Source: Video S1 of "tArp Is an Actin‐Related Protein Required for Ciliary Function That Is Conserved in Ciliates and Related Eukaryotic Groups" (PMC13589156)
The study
The authors examine which eukaryotes have tArp, a protein previously found in Tetrahymena cilia, where it lies in the cell, and how cells swim and move their cilia when the tARP gene is disrupted.

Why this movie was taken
It is the wild-type reference (strain B2086) in a set of high-speed recordings; the companion videos show two tARP knockout strains and two axonemal dynein mutant strains, filmed the same way. Cells were grown at 30°C in SPP medium. Single panel, grey-scale transmitted light, no fluorescent marker; the methods give a 20× objective for recordings of somatic cilia. Recorded at 2,000 frames per second (0.5 ms between recorded frames); whether the file keeps every recorded frame is not stated. 121 frames, with no printed clock, label or scale bar.

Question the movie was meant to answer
How do the cilia of a wild-type cell move, in beat and stroke, as a baseline for comparison with the other strains?

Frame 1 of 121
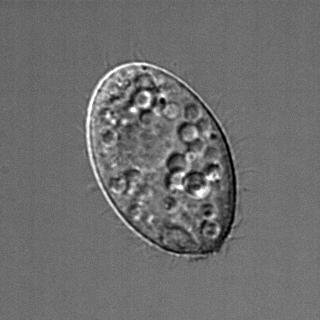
This is a single Tetrahymena, a ciliate that swims and feeds with hundreds of motile cilia set in longitudinal rows along its cortex. Each somatic cilium contains a 9+2 axoneme. Dynein arms on the doublet microtubules burn ATP to slide neighbouring doublets, and the structures linking them convert sliding into bending. From other work, the cilium makes a fairly straight power stroke that pushes water, then a bent recovery stroke closer to the cell surface. Neighbours beat slightly out of phase, producing metachronal waves. This wild-type cell sets the baseline stroke against which loss of tArp, a ciliary actin-related protein, or of axonemal dyneins can be judged.

The cell looks intact and well fed: its cytoplasm is packed with round vacuoles, many probably food vacuoles, around a smoother, finely granular area that is probably the macronucleus. A curved structure near the narrower end may be the oral apparatus, which would make that end anterior, though a contractile vacuole is possible. Fine cilia fringe the cortex, clearest along one flank and around the narrower end, some standing out and others curved or inclined, as expected if they occupy different phases of the beat. One frame cannot show stroke direction or frequency.

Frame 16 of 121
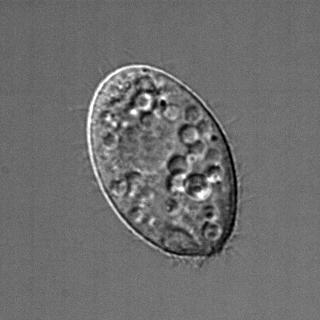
The cilia along the fringed flank finish a power stroke while the cell body hardly changes. At frame 1 a group on the upper stretch and mid-flank leans toward the broad end. Their tips sweep further that way and sink onto the cortex by about frame 13, which leaves the upper stretch sparse apart from a few upright cilia nearer mid-flank. On the opposite flank, tips held well clear of the cell also travel toward the broad end, and fine straight cilia now project there. Extended cilia sweeping toward the broad end would push water that way and drive the narrower end forward. In other work on wild-type Tetrahymena, the stiff power stroke runs from anterior to posterior (PMC9776847). If every recorded frame was kept, this spans 7.5 ms, about a third of a cycle at the 42 Hz reported there.

The vacuoles and presumed macronucleus shift together, by roughly 1% of cell length, toward the narrower end. This is probably slow propulsion rather than cytoplasmic streaming, and with the stroke direction it supports that end being anterior.

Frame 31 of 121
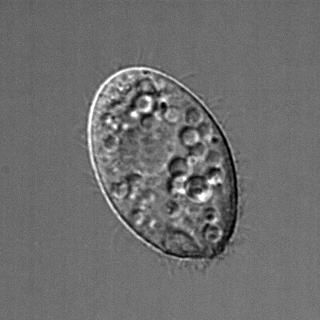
New power strokes start on the upper flank that looked sparse at frame 16. Just beyond the broad end, a low bent cilium unfolds around frame 26 and by frames 28 to 31 stands out with its tip toward the narrower end. This is the forward-pointing posture in which recovery ends and a power stroke begins. Nearer mid-flank another cilium is already in its stroke: it stands upright near frame 24 and leans toward the broad end by frame 30. Neighbouring regions are therefore at different points of the same dynein-driven cycle. At the broad end itself cilia stand nearly upright. On the opposite flank, tips again sweep toward the broad end and some long straight cilia give way to shorter profiles.

The cell advances another 1% or so of its length toward the narrower end, as strokes aimed at the broad end should make it do. If no frames were dropped, this is well below the roughly 400 to 500 µm/s reported for free swimming (PMC9776847, PMC8531007), perhaps because the cell is confined. The vacuoles keep their arrangement, so the cell shows no obvious rolling or streaming.

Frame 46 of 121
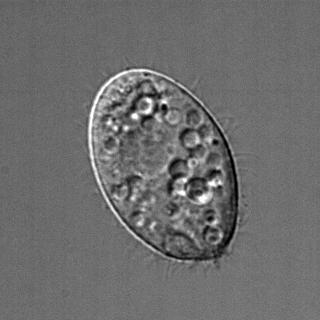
Individual cilia now carry out power strokes that can be followed. The cilium just beyond the broad end, which leaned toward the narrower end at frame 31, is upright by about frame 34 and lies over toward the broad end by frames 40 to 42. The sweep takes about 12 to 14 frames, or 6 to 7 ms if none were dropped. A neighbour does the same at nearly the same time. On the opposite flank a cilium swings from upright near frame 36 to leaning toward the broad end by frame 40. Both flanks therefore push water toward the broad end.

As the upper strokes end, longer cilia stand out at mid-flank, and at frame 46 some still point their tips toward the narrower end, at the start of their stroke. This later start farther along fits metachronal coordination with a delay running toward the narrower end on this flank, although some cilia may simply have entered the focal plane. The fringe at the narrower end also changes, from short, hooked profiles to longer, more spread ones.

The cell moves a little under 1% of its length toward the narrower end, with its vacuoles fixed relative to one another. Propulsion by these strokes is now a better explanation than drift, and makes that end anterior.

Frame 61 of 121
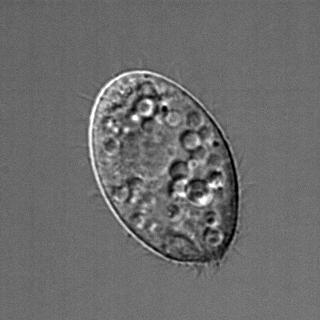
The cilia at mid-flank make their power stroke after those nearer the broad end. They stand upright around frames 48 to 52 and lean toward the broad end by frames 56 to 61, while the stretch beside the broad end is already nearly empty. Strokes were upright near the broad end about 14 frames earlier, so on this flank the delay runs toward the narrower end, against the direction of the stroke. On the opposite flank near the narrower end, a row of several cilia leans toward the broad end together around frames 50 to 58 and then sinks to the cortex. Long straight cilia also stand out farther along that flank, near the broad end. Such groups fit coordinated beating of neighbouring cilia, with each region at its own phase.

The mid-flank posture at frame 61, with cilia leaning rearward at the end of their stroke, returns to that of frames 5 to 8 rather than frame 16. If that is one full cycle, it lasted about 53 to 56 frames, or roughly 36 to 38 Hz with none dropped. This is a tentative estimate from one partial repeat.

The cell advances a little under 1% of its length, with its vacuoles in the same arrangement.

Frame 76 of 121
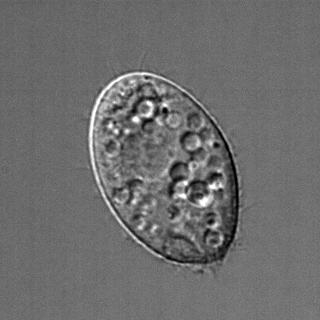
The cilia on the upper flank are between power strokes. That stretch is nearly bare apart from low, dark profiles close to the cortex, which are probably cilia bent near the surface and seen partly end-on during recovery. Other work describes the recovery stroke as a bent cilium returning in a plane parallel to the surface (PMC9776847), so most of it would be hard to see at the cell's edge. At the broad end, cilia stand nearly upright from about frame 69 and remain so at frame 76, holding that posture longer than flank cilia do. Along the middle of the opposite flank, extended tips still sweep toward the broad end.

Frame 76 most resembles about frame 20, some 56 frames earlier, when the upper flank was also sparse. This supports a beat of roughly 36 Hz if no frames were dropped. The broad end, where few cilia are in view, need not follow exactly the same timing.

The fringe at the narrower end shortens and clusters, probably as its cilia bend or leave focus. The cell advances just under 1% of its length, its vacuoles unchanged in arrangement.

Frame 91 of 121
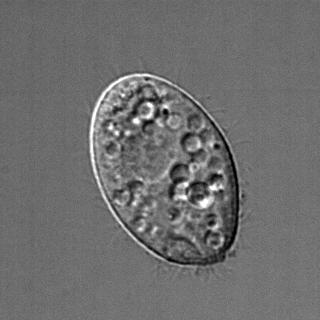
The cilia on the upper flank begin their next power stroke. That stretch is nearly bare at frame 76. A curved cilium rises just beyond the broad end around frames 83 to 88, and by frame 91 several bent or forward-leaning profiles are lifting off the cortex toward mid-flank. They start near the broad end and follow farther along, again a delay running toward the narrower end on this flank. On the opposite flank near the narrower end, a row of cilia stands upright around frames 82 to 90. The fringe at the narrower end opens from short clusters into longer, spread cilia, while fine cilia still project at the broad end.

Frame 91 closely resembles frame 35, when the previous upper-flank stroke was under way. This is the clearest repeat so far, 56 frames apart, and it puts the beat at about 28 ms, or 36 Hz, if no frames were dropped. That lies close to the 42 Hz reported for wild-type cells in other work (PMC9776847), while another study of bead-tagged cilia measured 21 ± 9 Hz (PMC12517402).

The cell advances just under 1% of its length without visible rolling.

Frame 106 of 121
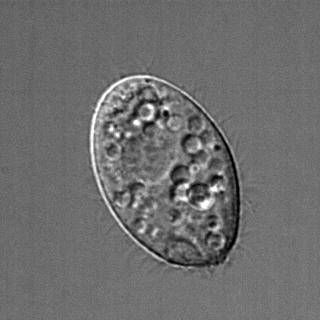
The upper-flank cilia carry out their power stroke. Several lean toward the narrower end around frames 92 to 96, stand steep and fully extended around frames 96 to 100, and lean toward the broad end by frames 102 to 106. The sweep again takes about 12 to 14 frames, roughly a quarter of the cycle, leaving most of the cycle for the return and for bent, low postures. On the opposite flank near the narrower end, a row of cilia leans over toward the broad end together by frame 106. Cilia closest to the narrower end are upright first and those farther back follow, so the delay on that stretch runs toward the broad end, opposite to the delay seen on the upper flank. A single wave running one way along the cell therefore does not describe the whole outline.

Frame 106 best matches frames 50 to 54, between 52 and 56 frames earlier, which agrees with a beat of about 36 to 38 Hz if no frames were dropped.

The cell advances just under 1% of its length, its vacuoles keeping their arrangement, so forward motion continues without visible rolling.

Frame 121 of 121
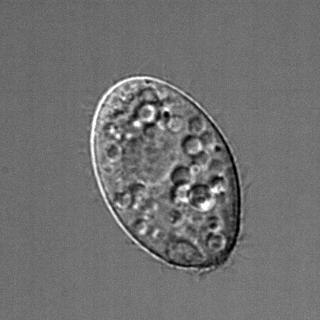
The upper-flank cilia end their power stroke and sink toward the cortex, leaving that stretch almost bare by frame 121, while some inclined cilia persist at mid-flank and beyond. On the opposite flank near the narrower end, the row that leaned over by frame 106 also flattens toward the cortex by about frames 116 to 120. Around frames 116 to 121, straight cilia reappear faintly on that flank near the broad end. The outward-pointing cilia beside the narrower end shorten into low clusters, probably because they bend toward the cortex or leave focus.

This state returns to that of about frame 4, close to two cycles earlier. Taken over the whole outline, the ciliary pattern repeats every 54 to 57 frames, or about 28 ms and 36 Hz if no frames were dropped.

The cell advances about 0.6% of its length, the smallest step so far, and nearly 7% over the movie, without visible rolling. The wild-type baseline is thus a repeating beat whose extended power stroke sweeps toward the broad end on both flanks and carries the cell narrower end first. The recovery stroke is only partly visible.

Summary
Wild-type *Tetrahymena* drives water with rows of motile cilia. In each axoneme, dyneins slide microtubule doublets and linking structures turn sliding into bending, as known from other work. The cilia beat throughout the movie, about 60 ms if no frames were dropped. Their pattern repeats every 54–57 frames (about 28 ms, or 36 Hz). On both flanks, extended cilia start with their tips toward the narrower end, stand upright, and sweep toward the broad end in about 12–14 frames (6–7 ms, roughly a quarter of the cycle). They then sink to the cortex. This power stroke is clear on the upper flank at frames 28–42 and again at 92–106, with a nearly bare stretch between. The cell advances nearly 7% of its length toward the narrower end, with its vacuoles holding their arrangement. Stroke direction and advance agree, so the cilia very probably propel it and the narrower end is anterior.

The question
The movie answers much of this. It gives the beat period, provided every recorded frame was kept, and the direction and approximate duration of the power stroke. The best single repeat is frame 91 against frame 35. Neighbouring cilia stroke in groups and regions differ in phase. On one flank the stroke starts near the broad end and reaches mid-flank about 14 frames later. On the opposite flank near the narrower end the delay runs the other way, so no single longitudinal wave direction is established. The recovery stroke is only glimpsed as low, dark profiles near the cortex, as expected if cilia return close to the surface and out of the focal plane. A full waveform and its amplitude remain unmeasured. As one cell over about two cycles, this is a limited baseline, and differences in the knockout or dynein mutant strains cannot be judged from it alone.

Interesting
1. The cell's advance slows: it moves about a quarter less in the second half than in the first, and about a third less in the last 30 frames than in the first 30. The beat continues, so thrust may be falling, or the cell may be touching a surface or losing an initial drift. I am confident of the slowing, not its cause. Longer tracking alongside passive beads would separate these.

2. The fringe at the narrower end changes between clusters (frames 61, 121) and spread cilia (frame 91), near the curved structure that may be the oral apparatus. Its signal repeats less cleanly than that of the flanks. Oral membranelles, which are bundled cilia, might contribute, or somatic cilia may simply overlap. Confidence is low. Focal series with oral-structure immunostaining would test it.

3. Some cilia at the broad, probably posterior, end stand upright for many frames (about 69–82) while flank cilia sweep through upright in a few. They may beat with a different timing or plane, or may swing along the line of sight. Confidence is low because few are in view. Kymographs at several cortical sites over many cycles, with verified frame timing, would measure local frequency and phase.

